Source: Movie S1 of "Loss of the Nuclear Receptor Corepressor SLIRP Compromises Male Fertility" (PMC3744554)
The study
SLIRP is an RNA-binding protein that represses nuclear receptor activity and is also found in mitochondria. The authors look at where it lies in mouse testis and sperm, make a SLIRP knockout mouse, and compare knockout with wild-type males in breeding, sperm production, sperm movement (by computer-assisted sperm analysis) and sperm ultrastructure.

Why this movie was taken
It is the wild-type sample, to be compared with a matching movie of knockout sperm. Sperm were isolated from the epididymis of wild-type mice and recorded after 30 min of capacitation at 37°C in human tubal fluid. Single panel, greyscale, 640 by 480 pixels, 361 frames, with bright objects on a dark background. No marker or dye is mentioned for this movie, and the type of illumination is not stated. No clock or scale bar is visible in the first and last frames; the frame interval and pixel size are not given.

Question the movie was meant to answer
How do sperm from wild-type mice move under these conditions: which ones move, in what manner, and do they travel across the field?

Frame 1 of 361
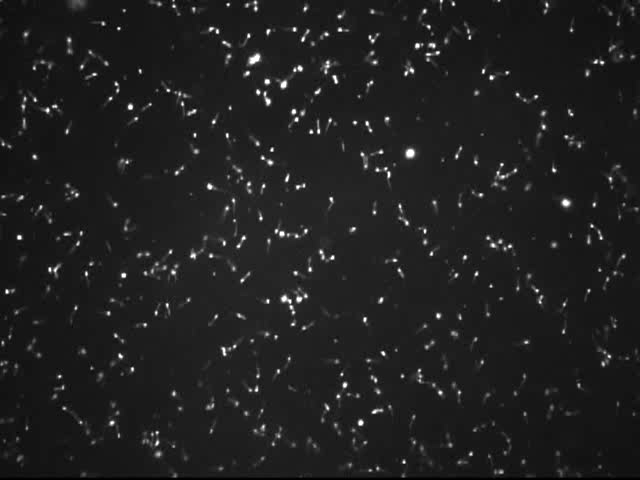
These are mature mouse sperm from the epididymis, each a head carrying condensed DNA and a long flagellum. Dynein motors slide the axoneme's microtubules against one another, and ATP-driven bending waves push the cell forward. Mitochondria wrap the midpiece just behind the head, while glycolysis along the principal piece supplies much of the ATP in mouse sperm. Sperm are stored nearly quiescent; in capacitating medium, bicarbonate raises cAMP and PKA activity to speed the beat, and calcium entry through CatSper later supports hyperactivated, whip-like beating. At 30 minutes, capacitation is probably still incomplete. This wild-type sample sets the motility baseline for testing whether losing SLIRP, an RNA-binding protein also found in mitochondria, impairs swimming.

The population is dense, with hundreds of sperm dispersed mostly singly and only a few small clusters, so widespread clumping should not prevent travel. Heads scatter light strongly, probably under dark-field illumination, and many trail a short, faint proximal flagellum; the thinner remainder is mostly unresolved. Paired bright spots could be touching sperm, or a head plus a flagellar bend or retained cytoplasmic droplet. The cells point in all directions, showing no common heading. A few larger round bodies may be other cells or debris. One frame cannot tell swimming sperm from immotile ones.

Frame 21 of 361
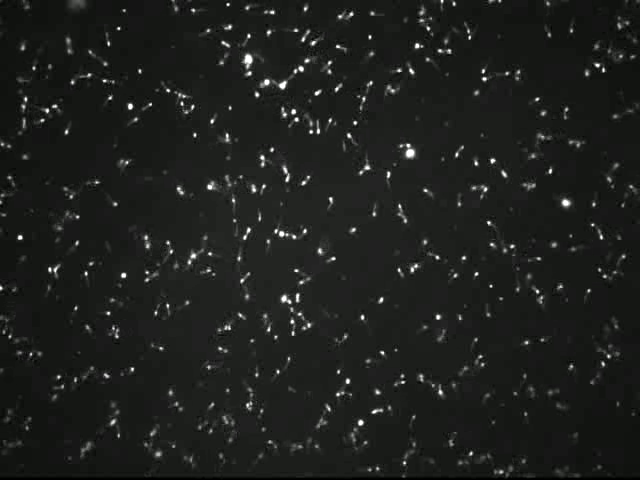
The population is mixed: many sperm are actively swimming or beating while neighbours stay still. Bulk flow cannot explain this, because the large round bodies and numerous single sperm hold their positions while cells beside them shift in different directions. The displaced cells must therefore be driving themselves, with dynein-powered flagellar bending turning ATP into thrust.

Among the active sperm, some leave their starting places and pass between stationary cells, whereas others swing their heads and bend their proximal flagella while staying nearly in place, probably stuck to the glass or to another cell. The bright clump in the upper field turns and changes outline, probably because attached sperm are pulling it in different directions. Several still sperm keep the same flagellar posture throughout and may be dead, quiescent or adhered.

The sharp reorientations could be early hyperactivation, but tethering or ordinary vigorous beating would look similar at this sampling, and without a frame interval speed cannot be judged.

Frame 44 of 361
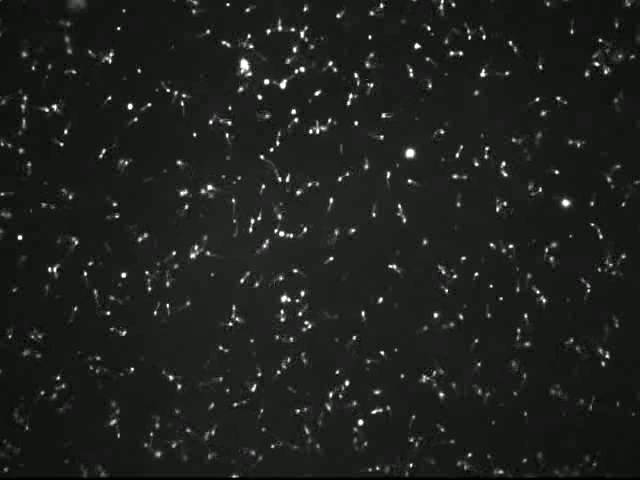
The motile sperm keep swimming through this interval, so their axonemes are still being supplied with ATP. Progressive cells thread between stationary neighbours on diverging headings, and some can be followed step by step: one leaves the flank of the large round body, which it had been passing, and swims steadily off by about five head lengths, its head swinging from side to side as the flagellum beats. The field neither empties nor accumulates cells on one side, as expected if sperm steer independently. Those diverging paths are the real argument against bulk flow; still cells alone are not, since they could be stuck to the glass.

The non-progressive fraction is also stable. Several sperm hold the same place and flagellar posture throughout, making a brief pause between beats less likely than death, quiescence or adhesion. Others flick their flagella beside them without advancing.

The upper clump slowly creeps by about one head length while its outline changes and the round cell nearby stays put. It is therefore at least partly free, probably hauled by the unbalanced thrust of attached sperm, because a local current should have carried its loose neighbours too.

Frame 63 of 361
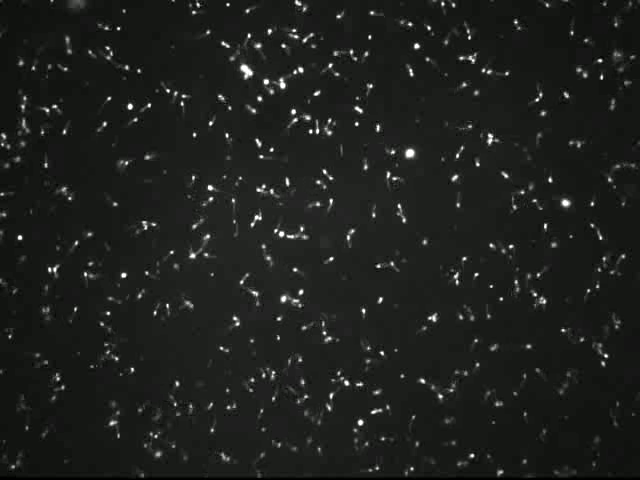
Three kinds of flagellar output now separate among these sperm. The progressive kind turns bending waves into net travel: one sperm just below the upper clump moves steadily away from it by a few head lengths. Near the middle of the field, another swims head-first up to a stationary sperm, reaches it about halfway through, and stays beside it with its tail swinging round from crosswise to lengthwise. What looks like one cell turning on the spot is thus a swimmer held up at a still neighbour.

A second kind spends ATP without travelling. Toward the lower edge, one sperm sweeps its head through about half a turn around a nearly fixed point, so its dyneins work but its thrust becomes rotation, most simply because it is stuck at one point; an asymmetric beat could contribute.

The third kind shows no visible beat. One sperm with a well-resolved, nearly straight flagellum keeps that shape throughout, fitting death or quiescence better than adhesion alone, which would normally leave an active tail free to bend.

The clump creeps further and lengthens while the adjacent round cell holds still, supporting uneven pulling by attached sperm.

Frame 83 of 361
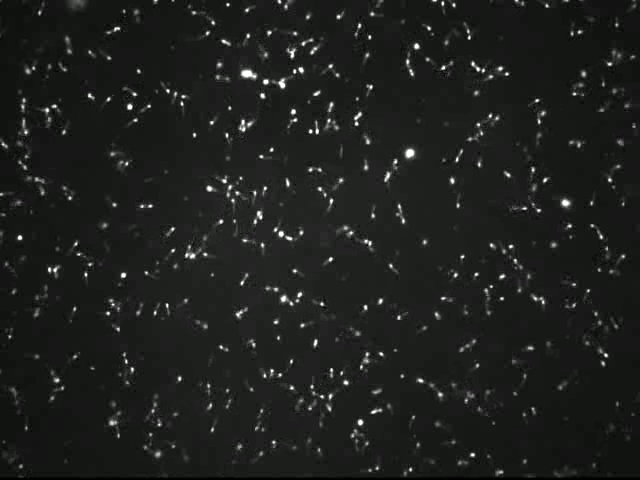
The motile sperm keep converting ATP into travel, so the cells around the upper clump change over this interval. Several swimmers have left their earlier places and others have appeared to the clump's left, while non-progressive sperm between them keep position and posture. This again looks like cell-by-cell differences in motility rather than a shared current.

The clump itself now mainly rotates. Its long axis stays oblique for most of the interval, then swings to nearly crosswise near the end, while the round cell beside it holds still. A late turn fits unbalanced flagellar thrust acting as torque on a partly anchored mass better than steady drift, although a passing swimmer could have nudged it.

Lower in the same area, a few fixed sperm are threaded by a swimmer: it comes in from the left, slips between them, turns sharply upward and is clear of them by the end. A second active sperm beside them keeps bending and reorienting without yet departing. Crowded still cells therefore redirect a swimmer more than they hold it, and the branching shapes it makes while passing are not evidence of hyperactivation.

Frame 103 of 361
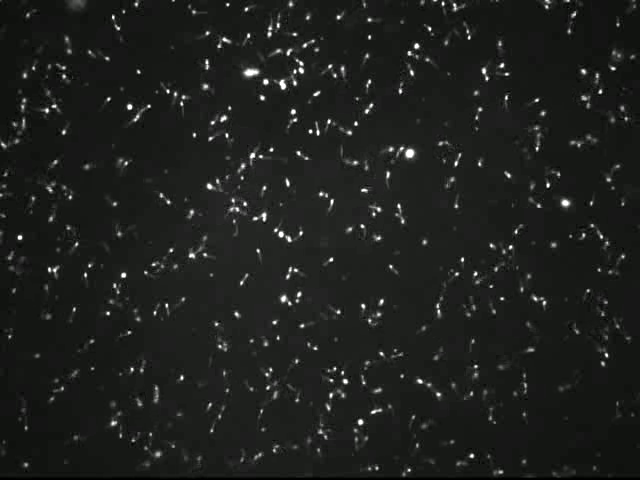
The motile sperm keep swimming among stationary neighbours, and they now show how brief their encounters can be. Left of centre, several active sperm crowd beside one with a bright, fixed head, then spread into a loose string by the end while that head stays put. Their separation argues against lasting agglutination there; chance crossing of paths probably explains the crowding better than attraction. Above them, one swimmer seems to leave a small group and reach a sperm with a straight, unmoving flagellum within a few sampled frames, although crowding makes its identity only probable. The straight-tailed sperm keeps its posture, so a close neighbour does not visibly rouse it.

The upper clump compacts, tilts back to oblique, then lengthens nearly crosswise again. This rocking revises my earlier reading of a single late turn: attached flagella probably exert fluctuating torque on a partly anchored mass, and one nudge from a passing swimmer is less likely.

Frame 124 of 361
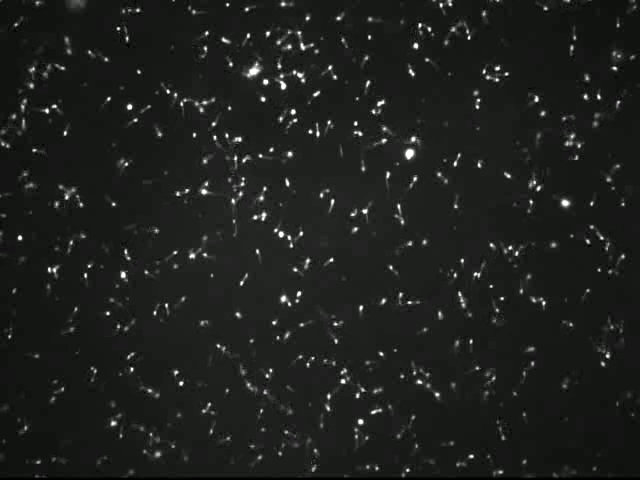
The active sperm left of centre keep spending ATP, and each follows its own path through the crowd. Together they form a crosswise row near the straight-tailed sperm, then bunch, and end as a ragged lengthwise column, while that sperm and the bright-headed one hold position. Members that can be followed move a few head lengths in different directions, some toward and some away from the column, so these rows are momentary alignments of independent swimmers among fixed cells. Some turn back within the crowd, so it does not empty, but nothing shows them bound to one another. Elsewhere, progressive sperm still change places among fixed neighbours.

The upper clump is smooth and nearly crosswise at first, then tilts oblique in the later part of the interval and gains faint projections. The adjacent round cell stays still, so this extends the rocking and supports torque from attached flagella. The projections are probably sperm protruding from the mass, exposed as it turns or newly caught; the frames cannot separate these possibilities.

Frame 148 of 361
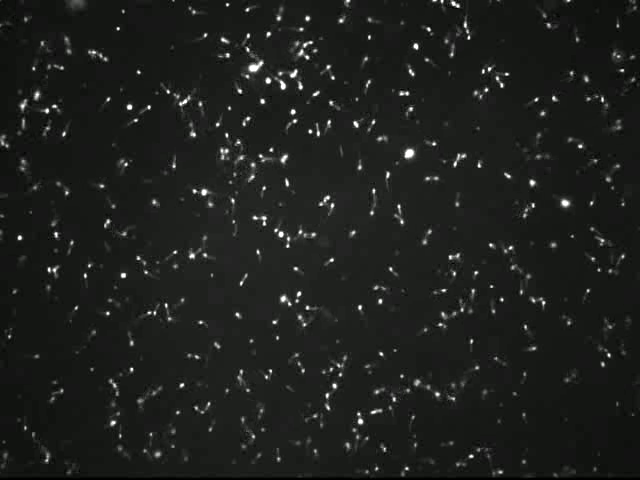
The motile sperm keep generating thrust, and their local groupings prove uneven in stability. The active crowd left of centre breaks from its column, spreads widely, then gathers into a loose, rounded group above the straight-tailed sperm, while individual members leave it. Its repeated loosening argues against firm head-to-head agglutination. Beside the large round body, sperm briefly form an arc and then scatter, as expected for swimmers crossing paths.

Right of centre, a swimmer that has reached a stationary sperm works over it and then draws away lengthwise, ending several head lengths beyond with its tail still over the still cell. The pair together look like one sperm turning and stretching, but the fixed head never moves. Contact held this swimmer up for some frames without trapping it, and its working flagellum carried it on.

The upper clump tilts toward lengthwise and back to oblique. The adjacent round cell finally shifts slightly, so it is not rigidly fixed as its earlier stillness suggested. Nearby cells hold still or shift differently, making a local push from the clump or a passing sperm likelier than drift.

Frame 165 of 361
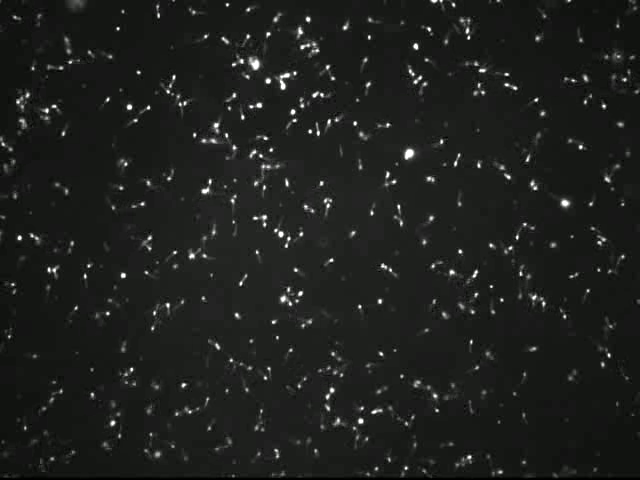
The motile sperm keep turning flagellar bending into travel, and one can probably be followed here. Starting in the short row of cells below centre, it leaves its stationary neighbours and moves steadily along a curved path toward an active pair above. A persistent curve suggests a beat biased to one side, as is common in mouse sperm, where the hooked head or contact with the glass can also turn the path. That is directed travel, without the erratic thrashing expected of full hyperactivation.

The active crowd left of centre stretches into an oblique string and then separates into two looser groups, while the straight-tailed sperm below keeps its posture. This split further weakens the idea of one mass bound together, though small tethered subgroups remain possible.

The upper clump loses its side projection and becomes compact, turning nearly lengthwise. A sperm that lay against it is gone, and others now sit beside it, so passing swimmers probably contribute to its changing outline. The round cell holds still again.

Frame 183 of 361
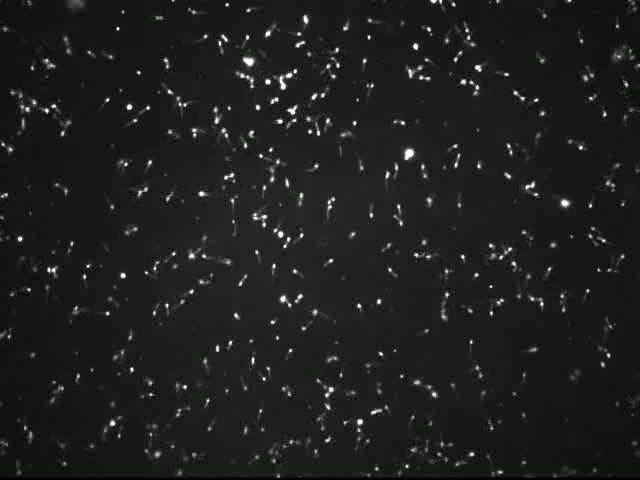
The active crowd left of centre loosens again: its crosswise cluster breaks into smaller groups, and by the end its members are strung out in a wide, ragged row while fixed neighbours hold position. Together with its earlier splits and regatherings, this fits passing swimmers better than agglutination. Below it, an active sperm, visible as two spots, slides past the bright-headed cell and ends near the head of the straight-tailed sperm, some four head lengths on. Its progress is about one fifth of a head length per frame, close to that of a lone swimmer in open space to the left, so the neighbours it passes cost it little. The straight-tailed sperm still does not respond.

To the right of the upper clump, several sperm briefly line up in an arc and then disperse, as independent headings crossing would produce. The clump swings from nearly lengthwise through oblique to nearly crosswise and ends slightly displaced from the round cell, which barely moves. Attached flagella therefore probably still haul it as well as twist it. Progressive and non-progressive sperm coexist as before.

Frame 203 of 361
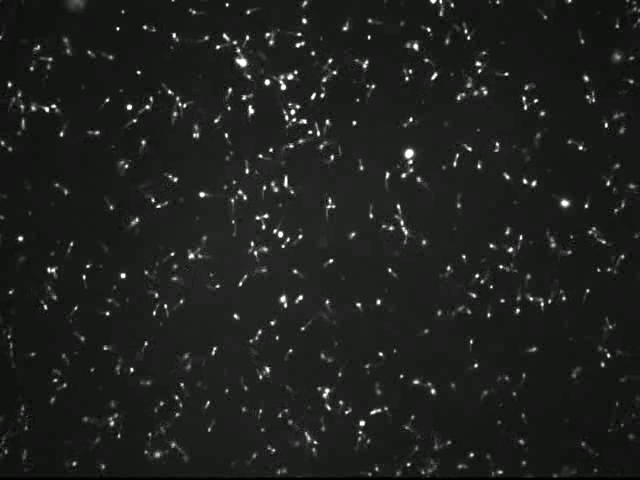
The motile sperm now show how an obstacle or a stationary neighbour can hold them up without stopping the beat. Beneath the large round body, two or three active sperm converge, bend into changing branched and arc-shaped arrangements, and stay close to the end, while the body holds its place and loses the small projection on its flank, probably a sperm that lay against it. Sticking to its surface would explain this lingering, though collisions or replacement by new swimmers could look the same.

Further down, a loose active group works across toward a stationary V-shaped pair and reaches it by the end, forming a branched cluster. The pair's own posture barely changes, so this is probably an encounter rather than a response.

The upper clump stays nearly crosswise for most of the interval, then turns oblique and moves further from the round cell, which holds still. Sperm passing beneath or caught along its edge probably add to the uneven pull. Immotile neighbours persist throughout.

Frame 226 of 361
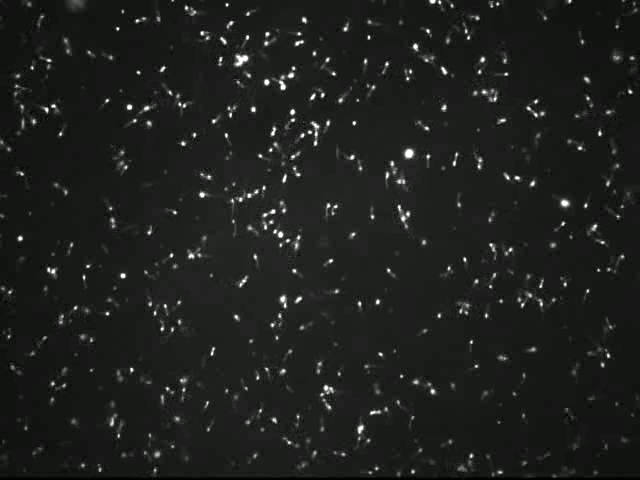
The upper clump now opens, giving the best evidence so far that it contains several loosely joined bodies, probably sperm heads. It stays compact while it rocks, then loosens late in the interval into a branched mass of distinct lobes, while the adjacent round cell holds still. Unbalanced flagellar thrust could be prying its members apart, although newly arriving sperm could add lobes too; no member is clearly seen swimming free.

The active sperm left of centre briefly bridge two groups with a ragged lengthwise chain. The chain then thins, leaving an open ring above and a tighter group below. Such quick rearrangement argues against firm agglutination and fits swimmers passing among fixed cells. The straight-tailed and bright-headed sperm beside them keep their positions and postures.

Beneath the large round body, one of the lingering swimmers pushes against its lower edge, slides round its flank and swims off, so it was delayed by the body without sticking. Another stays below, curling, and is heading down by the end. Further down, swimmers crowd over the V-shaped pair: its upper member keeps its place, but the lower one can no longer be recognised where it lay.

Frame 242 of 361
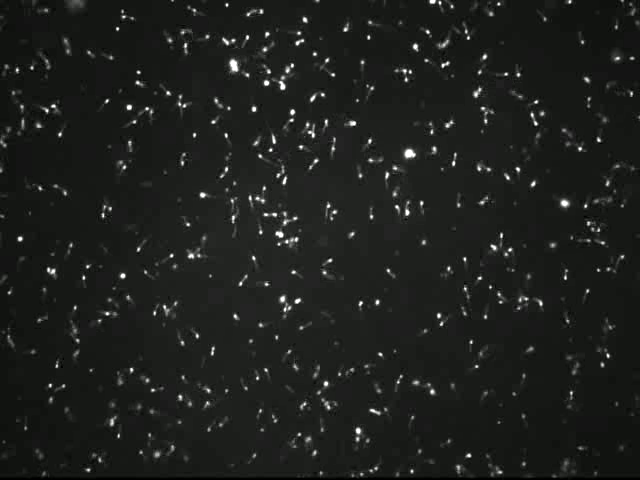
The upper clump closes up again almost as soon as it had opened, so its members are still held together. Its branched lobes first draw into an elongated, nearly lengthwise mass, then it rocks and shortens into a compact oval, a little further from the round cell, which stays put. That weakens my suggestion that thrust was prying it apart: the lobes were more likely revealed by rotation or supplied by sperm touching it briefly, and it continues to be hauled by uneven beating.

Beneath the large round body, active sperm link into a ragged lengthwise chain, which then breaks up, leaving a few sperm side by side below: crossing swimmers plus anchored cells. To their left, a swimmer runs into a stationary sperm, turns over its head and swims away upward, leaving the still one exactly as it was.

The V-shaped pair fared differently. Its upper member is unmoved, but a sperm now lies lengthwise beside it, two to three head lengths from where the lower member had been. Either the swimmers pushed that cell round or it went and another took its place, so a crowd of beating neighbours can probably displace a still sperm. The other stationary cells keep their postures.

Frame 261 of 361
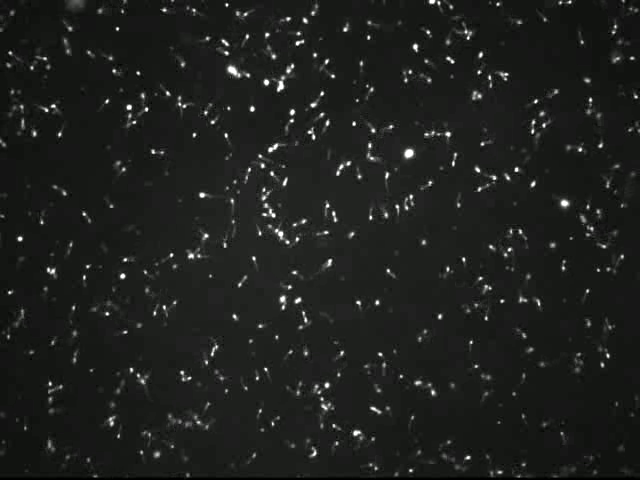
The active sperm left of centre spread along a curved line. Their dense lower cluster opens into a loose loop, then joins the cells above in a wide C-shaped arc by the end. Much of the arc is anchored: the bright head at its lower end and several sperm along its length hold their places throughout, and swimmers moving down and out between them fill the gaps. Overlapping paths among fixed cells therefore explain the curve, with no need for anything joining its members.

Beneath the large round body, active sperm curl into a small ring midway, open into an arc, and finish side by side in a ragged row. This speed of rearrangement shows the dyneins are working, but a shared alignment is probably accidental.

Lower down, a swimmer comes up to a stationary sperm, makes a V with it, and swings in until the two lie along a single oblique line. The still sperm keeps its place, so the change is the swimmer's own work.

The upper clump stays nearly lengthwise, then turns oblique with a lobe reaching toward a neighbouring sperm, probably a new contact.

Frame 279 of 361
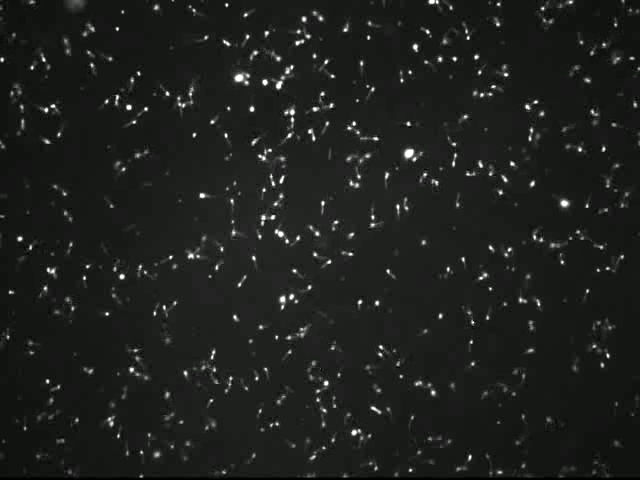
The active sperm left of centre are swimmers passing through a fixed framework of still cells. Their C-shaped arc opens and narrows into a ragged lengthwise column, yet the brightest head at its lower bend and a short sperm along its inner side barely move while the cells between them change. The group beneath the large round body is likewise mixed. Two lengthwise sperm keep their posture while their active neighbour swims away from them by two to three head lengths, then reaches another still sperm and lies across it as a V. It is therefore progressing from one stationary cell to the next, with the V made by two cells.

One sperm to the right of that body approaches stepwise and ends against its flank, probably a chance collision, with sticking still to be shown.

The upper clump stretches nearly crosswise, then compacts, ending closer to the round cell with two small sperm beside it. This reverses its earlier retreat while nearby cells hold almost still, fitting shifting flagellar pull better than steady drift.

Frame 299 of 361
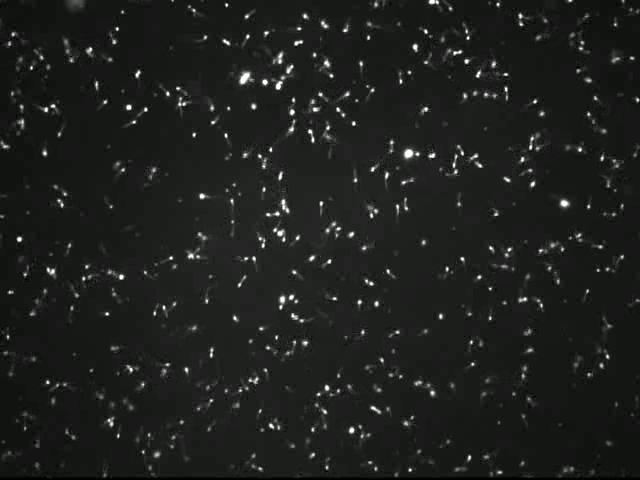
The sperm that reached the large round body's flank did not stay. Early in the interval it slides off that flank and swims away below, so chance collision now looks likelier than sticking. A small bright spot then stands out just beside the same flank and holds still to the end; it could be a cell or debris resting there. Active sperm from the left then worked toward the body and curved beside it, while the straight sperm below kept their posture. Collision can evidently delay a swimmer without stopping its dyneins.

Left of centre, the curved column breaks in its middle and shrinks to small groups around the fixed bright head, as expected if active cells were passing through. At upper right, a short, evenly spaced row of spots ends the interval. One of its spots is a sperm that stays put, and the rest arrive as swimmers over the preceding frames, so this is a chance alignment of several cells. A single fast sperm recorded repeatedly is unlikely, because swimmers advance much less per frame than the spacing between the spots.

The upper clump turns from nearly crosswise to oblique and again moves closer to the still round cell, consistent with fluctuating flagellar pull.

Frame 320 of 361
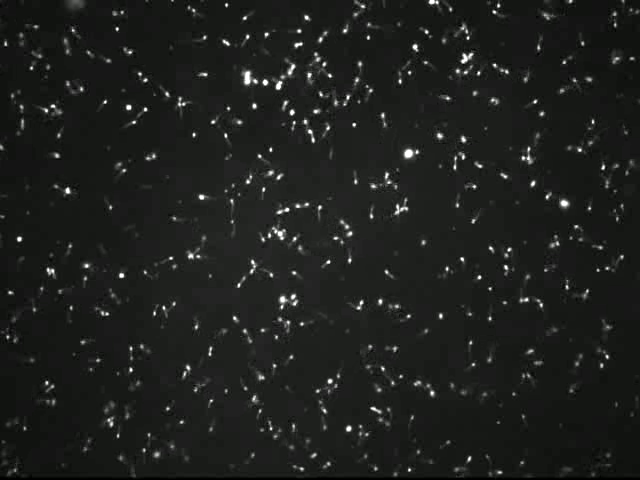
The motile sperm are still beating strongly, and their passing paths keep redrawing apparent groups. Left of centre, cells around the fixed bright head form a small ring, then a column, then an arc whose upper arm is a row of nearly evenly spaced spots leading toward a straight, motionless sperm. That arm is two sperm, each seen as two bright spots: one creeps a little and then rests, the other works along toward the straight sperm. Doubling of this kind, a head with probably a bright bend of its own flagellum, makes counts of cells in such chains too high. The similar row at upper right breaks up at once as its swimmers go separate ways around a fixed cell.

Beneath the large round body, active sperm make a crosswise row and one reaches the two lengthwise sperm, turning them into a branched cluster; the pair barely moves, suggesting a chance encounter.

The upper clump swings from oblique to lengthwise midway and then holds. A bright spot ends between it and the still round cell, where a faint projection lay earlier: probably a clump member turned into view, or a newly arrived sperm.

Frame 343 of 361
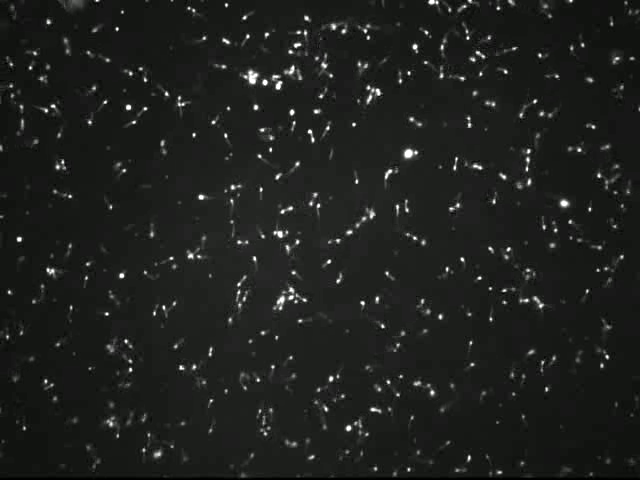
The swimmer that met the two lengthwise sperm beneath the large round body has moved on, making this encounter easier to interpret. The branched cluster resolves into the same two still sperm, while an active sperm works down past them and then turns away along a bent path. Contact thus delayed it without lasting adhesion or rousing the pair.

Left of centre, the swimmer in the spaced row reaches the head of the straight sperm, lies beside it for several frames, then turns and begins to move off past it; the straight sperm does not stir. Nearby, an oblique string assembles late in the interval from separate cells: two still sperm mark points along it, one swimmer works up beside the upper of them, and another comes in at the lower end. The string holds its place because parts of it are anchored, so it needs neither sperm bound together nor one circling cell.

The upper clump breaks its smooth outline into lobes again and moves toward the still round cell, over the spot that lay between them, probably a sperm it absorbed or hid. Reversible opening suggests loosely joined members under fluctuating thrust.

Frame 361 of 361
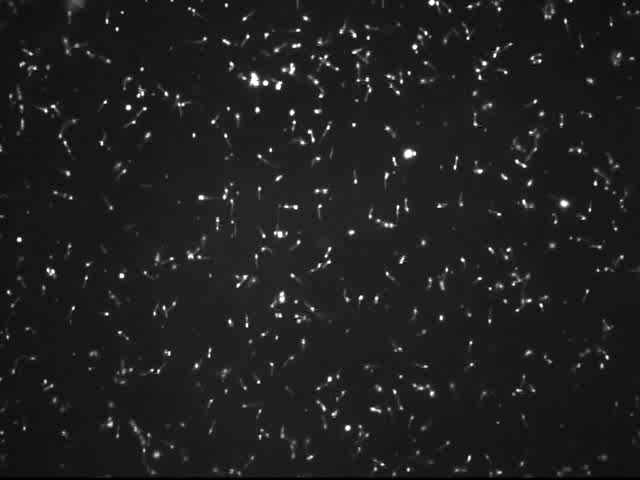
The motile wild-type sperm are still making thrust as the recording ends. The oblique string comes apart: a swimmer at its upper end crosses a still, lengthwise sperm and curves off below it, a second at its lower end swims away in the opposite direction, and the cell left between them is a stationary sperm that never moved. The string was therefore crossing swimmers lined up with anchored cells. Further down, the dense active group disperses around a bright cell that stays put, again as expected when moving sperm cross anchored ones.

The upper clump draws its lobes into a compact, lengthwise mass and comes to lie close against the adjacent round cell, which holds still, so its opening reverses once more.

Over the whole movie, progressive, in-place and motionless sperm coexist, and many motile cells travel on their own headings, a few of them followed for a third of the field or more. Absolute speed and hyperactivation cannot be judged here, nor can SLIRP's contribution without the knockout comparison.

